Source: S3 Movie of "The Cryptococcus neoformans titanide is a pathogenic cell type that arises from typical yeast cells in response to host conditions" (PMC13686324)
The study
The authors characterise titanides, small oval cells (2–4 µm) of this fungal pathogen found in host-like cultures, and compare them with typical yeast (5–7 µm) and large titan cells (>10 µm).

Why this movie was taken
Live imaging of single cells in rich medium (YPD, 2% glucose), perfused at 1 µl/min. The caption says 72-hour typical cells, the control for a titanide movie (S2). Unsure: the first frame shows a small oval blue cell, about 2.5–3 µm, and the view changes between first and last frames, which would fit S2 (titanides, three replicates joined end to end) better. Transmitted light in grey; the blue is probably calcofluor white, a chitin stain put on titanides before loading. The paired pillars are cell traps. Methods: 30 °C; every 10 min for 12 h (typical) or every 20 min for 5–17 h (titanides). Printed clock 00:00 to 20:20, probably h:min; it may restart between clips. Scale bar 10 µm.

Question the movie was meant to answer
What do the cells do over time in rich medium, in size, shape and division, and how fast?

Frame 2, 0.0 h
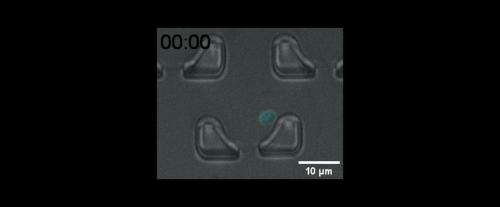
A single, unbudded *Cryptococcus neoformans* cell sits against one arm of a trap while rich medium flows past, and the experiment asks whether and how fast it grows and divides. This yeast is enclosed in a chitin- and glucan-containing wall, with a polysaccharide capsule outside that plain transmitted light barely shows. To enlarge, it must take up nutrients, build mass and loosen and extend its wall under turgor. To divide, it normally directs secretion and wall synthesis to one site, pushes out a bud, passes a nucleus into it and closes the neck with a chitin-rich septum. With glucose and amino acids plentiful, cycling yeast of this species bud about every 75-90 min (PMC5137879, PMC6620289); a small or quiescent cell may first need a long growth phase to reach budding size.

This cell is oval, roughly 4 µm long and a little over 3 µm wide, with no visible bud, so it is probably in G1 or resting. That size and shape fit a titanide better than a 5-7 µm typical cell. Signal over the whole cell is probably calcofluor bound to chitin, marking the wall present at loading; wall made later should carry little of it. One frame cannot show whether the cell is alive or metabolically active.

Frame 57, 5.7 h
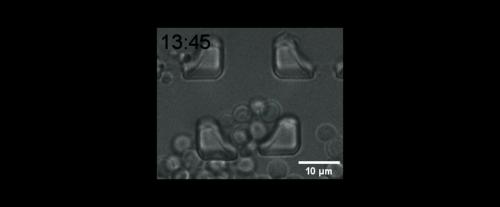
The titanide-like cell has left its resting state, regrown to typical yeast size and founded a budding lineage; by the printed clock this took 13 h 45 min. Growth came first: the oval cell looked round within 45 min, partly perhaps because it turned, and then widened from about 4 to roughly 5 µm by 05:30, which fits turgor-driven wall expansion around its whole surface. Its first bud appeared only at 06:30, so the delay probably reflects building enough mass to pass the G1 size control.

Growth then shifted to the buds. The first daughter dropped into the trap opening by 08:15 and was gone 15 min later, presumably carried off by the flow, while a second bud was already growing on the mother and reached about 4.5 µm by 09:15. The mother stayed near 5 µm. Both daughters are unlabelled, as expected if their walls were newly made, while the mother's label faded through wall expansion, dye loss or bleaching. By 11:30 there were about five cells, with small ones beside both mother and second daughter, so both had probably budded. The first two buds came about 1 h 45 min apart. Cells from outside the trap may have joined the later crowd.

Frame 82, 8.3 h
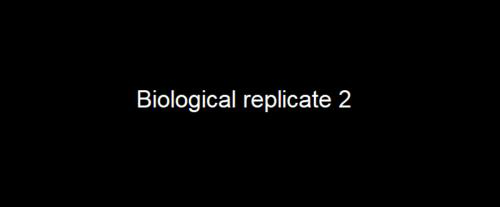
The yeast population reached the stage where space limits it: between 13:45 and 16:45 cells filled the gaps around the trap and reached the next row, and by 18:00 they were packed in overlapping layers. Visible cells rose roughly threefold in those 3 h. Division about every 1 h 45 min could account for this, but cells also pressed in from beyond and beneath the trap, so the rise is not one founder's doubling rate. Most cells stay near 4-5 µm, so the progeny hold a roughly typical yeast size rather than returning to titanide size. One cell about 5 µm across, probably the founder, kept faint calcofluor until 16:30, by when the growing crowd had carried it from the trap arm up to the next row of traps; the label on its old wall thus outlasted several rounds of budding.

From 18:00 on, crowded cells looked more angular, probably through turgid walls pressing together; overlap hides whether division slowed. The title card starts another replicate, supporting the titanide identification; it is not a later state of this lineage.

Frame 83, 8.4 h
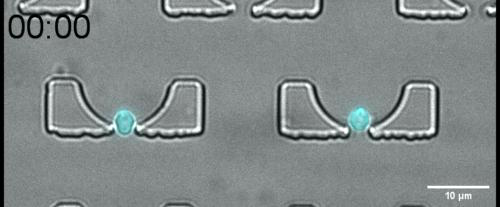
Two new founders are at time zero, so this is an independent restart rather than a change in the earlier lineage. Each trap holds one *Cryptococcus* cell, about 3.3-3.5 µm wide and 4-4.5 µm long, oval and without a clear bud. That is near the upper end of the titanide range and close to the first founder's starting size, so both cells are probably unbudded and resting or in G1.

Both cells carry strong label, probably calcofluor on the chitin of their existing wall, which will help tell founders from unlabelled progeny. The left cell is slightly brighter toward one pole, and the right cell tapers a little there. A chitin-rich birth scar could explain this, but so could focus or a small offset between the images.

With two founders under the same flow, the movie can now test whether the earlier long delay before budding is typical of titanides or varies from cell to cell. Neither growth nor viability can be judged yet.

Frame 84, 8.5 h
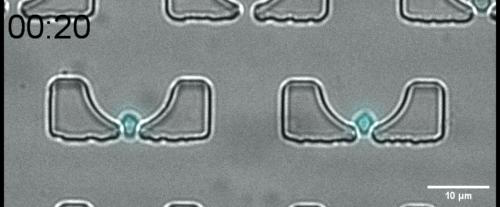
Both founders are still single, unbudded cells after their first 20 min in rich medium, with no measurable growth or division. Their smaller, more angular outlines are not shrinkage or wall collapse: the trap edges reversed contrast at the same moment, so the focal plane moved, and each cell's lower end now tapers into its opening, where it is probably wedged by the flow. Size cannot be compared across this step. Both cells keep their calcofluor label, so the chitin-bearing wall laid down before loading is still there.

Little visible change is expected this early. If the founders are resting, they are probably sensing glucose and amino acids and restarting ribosome and protein synthesis before their walls expand; none of this shows here. The first founder needed several hours to widen and did not bud until 06:30.

The right founder's bright pole is no longer distinct, which weakens the birth-scar idea. A third labelled cell at a neighbouring trap was probably brought into view by the shifted field.

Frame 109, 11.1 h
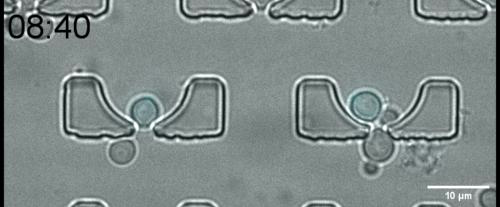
Both founders have repeated the first founder's sequence: whole-cell growth first, then budding. By 04:40 each had widened to roughly 4.5 µm, probably by turgor stretching the wall while new material was inserted. Surface growth may have diluted the calcofluor, which faded over this period, though bleaching or dye loss could add to it. The founders' lower ends stayed pointed as they grew, as expected for cells wedged in an opening.

Unlabelled buds pushed through both openings by 05:00, about an hour and a half sooner than in the first replicate, so a delay of several hours is reproducible but its length varies; it probably reflects rebuilding mass to reach a G1 size threshold. Daughters lack label because their walls were made after staining. Founders now grow little, as expected when secretion turns toward buds.

The left founder has already cycled: daughters emerged at 05:00, 06:00 and 07:20 and each left the opening, the third, about 4.3 µm across, being free at 08:40. Such short intervals mean that the lag belongs only to the first cycle. The right founder, now about 5 µm, lost its first daughter downstream and has been pushed off the opening by its second, which appears to be budding itself.

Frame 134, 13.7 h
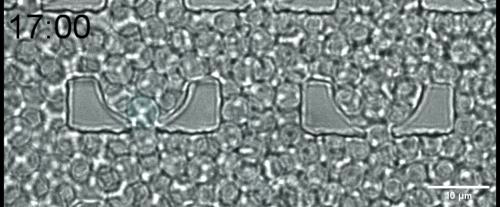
The founders now behave as established mothers, sending new growth into successive daughters. Below the left founder, new buds appear by 09:00, 10:00, 11:20, 12:00, 13:00, 14:00 and 15:00, each swelling and leaving the opening before the next. Counting from its first bud, that is ten daughters at a mean interval of about 1 h 7 min, close to the 75 min bud period known in rich medium (PMC5137879) and far shorter than the lag before the first bud. All emerge through the opening; in other work this species repeatedly buds from one site (PMC7957021), although here the trap could impose it. The right founder stays near 5 µm, is at the rim of its trap by 12:40, slides into the gap between traps beside a smaller unlabelled cell by 14:20 and is out of view 20 min later. The founders' label hardly fades while they no longer enlarge, which supports dilution by growth as a cause of the earlier fading.

Around them, 4-5 µm yeast fill the channel by 15:40 and overlap by 17:00. Division contributes, but clusters also arrived upstream of the founders, and the cells left of the trap were cleared between 12:40 and 14:20, so crowding gives no lineage doubling time. Pressed cells look angular from 11:20 on, probably deformed by contact.

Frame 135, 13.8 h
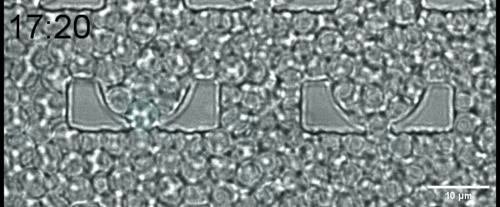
The packed yeast population keeps being reshuffled, as it has since the channel filled, with no sign of a new event. Many cells around the traps look different after 20 min, but the change is no greater than in the preceding steps, and slight refocusing through overlapping layers adds to it. Division alone would contribute little: even a population doubling in 1.3-2 h would gain only about 12-20% in this time, too little to count here. A round, unlabelled cell about 4 µm across now sits beside the left founder against the trap arm, where only smaller, indistinct profiles lay before. A bud could hardly reach that size so quickly, so this cell was probably pushed in from the crowd or came into focus from another layer. Perfusion and the pressure of dividing cells could both drive such movement.

The left founder stays lodged in the opening, still identifiable by its probable calcofluor label. Its outline remains broken up by overlap or focus, so neither budding nor label loss can be judged. The newcomer's round shape suggests that crowding does not deform every cell; turgor and a stiff wall probably resist it.

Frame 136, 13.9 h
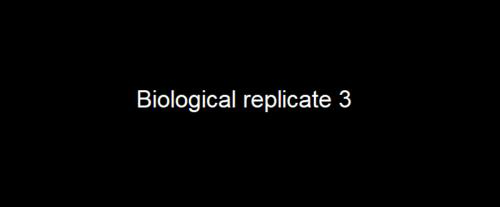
No cells are visible here: the movie has moved to a third biological replicate, so the packed yeast did not die or wash away. The second lineage was last seen at 17:20, with the left founder still probably carrying some calcofluor on its old wall and unlabelled cells filling the space around it. Whether those cells would have slowed division as they crowded remains unanswered.

Three founders in two replicates have followed the same order: an oval, labelled cell enlarges over several hours, buds, then supports a population of roughly 4-5 µm yeast. This fits a reversible small state, in which cells probably rebuild mass before entering the budding cycle. The first bud came at 06:30 in one replicate and 05:00 in the other, so a third can test how far that delay varies between cultures. Three joined replicates, label on the founders and runs well beyond 12 h all match the titanide protocol better than the typical-cell control, although the movie has no typical cells for comparing the lag.

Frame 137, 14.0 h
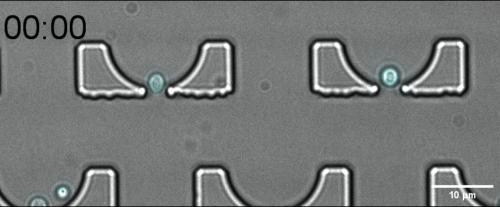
The third replicate begins with a fresh set of resting or early-G1 founders, each still to regrow before it can divide. The two *Cryptococcus* cells at the upper traps are unbudded ovals about 2.5-3 µm wide and 3.3-3.5 µm long, well within the titanide range and smaller than the second replicate's founders. If a G1 size threshold sets the delay, these cells have more mass to build and should bud later, unless they grow faster.

Both cells carry label, probably calcofluor on wall chitin made before loading. The left cell narrows toward the trap opening, where flow probably lodges it; the right sits just upstream. Their internal rings or bright centres could be a vacuole or other organelle, but focus could produce them too.

Two more labelled cells lie in a lower trap, one only about 2 µm across, so founder size probably varies. Neither growth nor viability can be judged yet.

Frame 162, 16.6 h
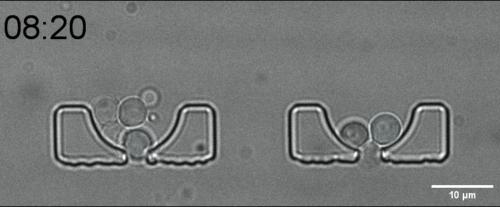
The third pair of founders has left the resting state and entered the budding cycle. Whole-cell growth again came first: both widened to nearly 4 µm by 02:40, probably as turgor stretched a wall being built around the whole surface, and the calcofluor signal faded. The left founder had a bud by 05:40 and a second by 06:40-07:00, so its next cycle took only about an hour. The right founder, by then about 5 µm wide, showed a small bud by 06:20; 40 min later this was an unlabelled neighbour of roughly 4 µm, which fits a daughter wall made after staining.

These founders budded 40-80 min later than the second pair, which fits their smaller starting size if budding waits for a threshold. Defocus between 05:00 and 06:00 could hide an earlier small bud, however, so the difference is uncertain.

At 08:20 the left founder has two unlabelled cells upstream. The older, about 4.5 µm, bears a small bud first seen at 08:00, some 2 h 20 min after it emerged itself; daughters are thus dividing already, but after a longer first cycle than their mother's. A profile in the right opening, seen from 07:40, is another bud, from the founder or its daughter. Buds on the upstream side show that the trap opening does not dictate bud direction.

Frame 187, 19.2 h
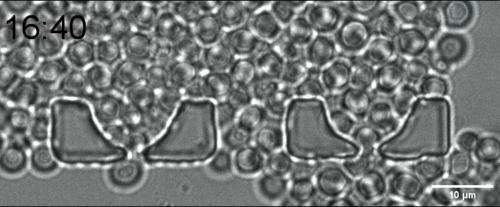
The third pair of founders has built two growing colonies, giving the movie's clearest estimate of proliferation after regrowth. While the clusters were still separate, the left one held roughly 6 visible cells at 09:40, 13-14 at 11:00 and nearly 30 at 12:40; the right rose from about 5-6 to 8 to 16. This means doubling in about 1.3 h on the left and 2 h on the right, so daughters must be budding too, without the founders' long delay, probably because they start near typical budding size. Hidden layers, or cells beyond the field, could shift these counts.

Calcofluor stays on one cell per cluster, as expected if each bud makes its wall anew. Expansion probably shoved the right founder, still about 5 µm, out to the colony edge, where a faintly labelled cell remains at 16:40; the left founder is lost in the crowd after 15:40.

The colonies merged by 15:20, then overlapped. Interior cells became polygonal while edge cells stayed round, supporting contact pressure as the cause. Overlap again hides any slowing.

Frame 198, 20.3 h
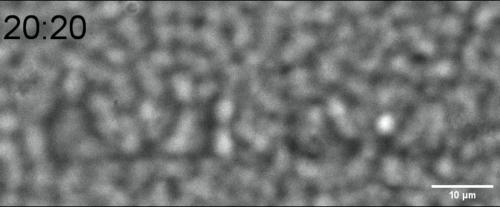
The titanide-derived yeast took over the remaining space and became a crowd several layers deep. At 16:40 a round cell about 4.5-5 µm wide at the colony's edge carried a roughly 1.5 µm bud, absent 20 min before and over 2 µm across by 17:00, so division was still running at the edge beside the labelled founder. The open margin beside the right trap then filled between 17:20 and 18:00, and the gap below the left trap by 18:20-18:40. Forty minutes is too short for local division alone; growth throughout the crowd probably pushed cells outward, with some arriving on the flow.

From 18:40 single cells become hard to resolve, and by 20:20 the trap edges have nearly vanished too. Light scattered by stacked cells or lost focus therefore explains the blur better than lysis. The pillars stay clear of cells until about 19:00; mottling over some of them after that might be yeast squeezed into a layer above or below, but in so blurred an image it could equally be out-of-focus light, so any lifting of the chamber is a guess.

No founder label can be followed to the end, and any slowing of division in the interior stays hidden. The earlier hours still show the main result: small, apparently resting cells regrow, then bud into a proliferating population of roughly 4-5 µm yeast.

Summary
Small, probably resting *Cryptococcus* cells behaved as a reversible state: in rich medium they regrew, then budded. Printed times restart for each of three replicates. Founders began as unbudded ovals, about 2.5-3.5 µm wide and 3.5-4.5 µm long, carrying probable calcofluor on their existing wall. Growth came first and involved the whole cell, probably through turgor and wall insertion, reaching about 4.5-5 µm wide over several hours. First buds appeared at 06:30 in the first replicate, 05:00 in both founders of the second, and 05:40 and 06:20 in the third. Growth then shifted to the buds, and founders cycled quickly: the second replicate's left founder made ten daughters between 05:00 and 15:00, one about every 1 h 7 min. Daughters were unlabelled, as expected if their walls were built anew, and soon budded themselves; one did so about 2 h 20 min after emerging. In the third replicate, visible cells in two colonies rose from about 6 to nearly 30 and from 5-6 to 16 between 09:40 and 12:40. By roughly 17:00-18:00, yeast of 4-5 µm filled the space in each replicate and overlapped.

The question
Largely answered for titanides. The frames are identical to those of the paper's titanide movie, S2, so the founders are titanides and the typical-cell control is missing. They became larger and rounder, then budded after 5-6.5 h, giving progeny of about 4-5 µm, at or just below typical size. The lag belongs to the first cycle only: afterwards one mother budded about hourly and the first founder's first two buds came about 1 h 45 min apart, while whole colonies doubled in about 1.3 h and 2 h. Colonies are slower than the fastest mother, as expected if new daughters need longer for their first bud, which is known in this species (PMC6620289). The last crowded frames cannot be used to time division, and without typical cells the movie cannot show whether the lag is specific to titanides.

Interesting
1. Starting size predicted the lag only loosely: the smaller third-replicate founders budded 40-80 min after the larger second-replicate pair, but the first founder, similar in size to that pair, took longest. Size and exit from rest may both set the delay. Confidence is low, with five founders and focus affecting size and bud detection. Test by tracking many cells' volume with a G1/S or ribosome-synthesis reporter.

2. The second replicate's left founder sent ten successive buds through the same opening, suggesting a reused bud site, as other work on this species reports (PMC7957021). Confidence is moderate: the trap may have guided them, and third-replicate cells also budded upstream. Test in open chambers with bud-scar and septin markers, comparing polarity mutants.

3. Crowded interior cells became polygonal while edge cells stayed round, and one edge cell was still budding at 16:40-17:00. Growth probably generates pressure strong enough to deform walls, but whether pressure slows division inside is hidden. I am fairly confident of the deformation; any spread over the pillars or chamber lifting is a guess. Test with 3D imaging and deformable chambers of known stiffness, measuring division rate and wall-stress signalling as pressure rises.

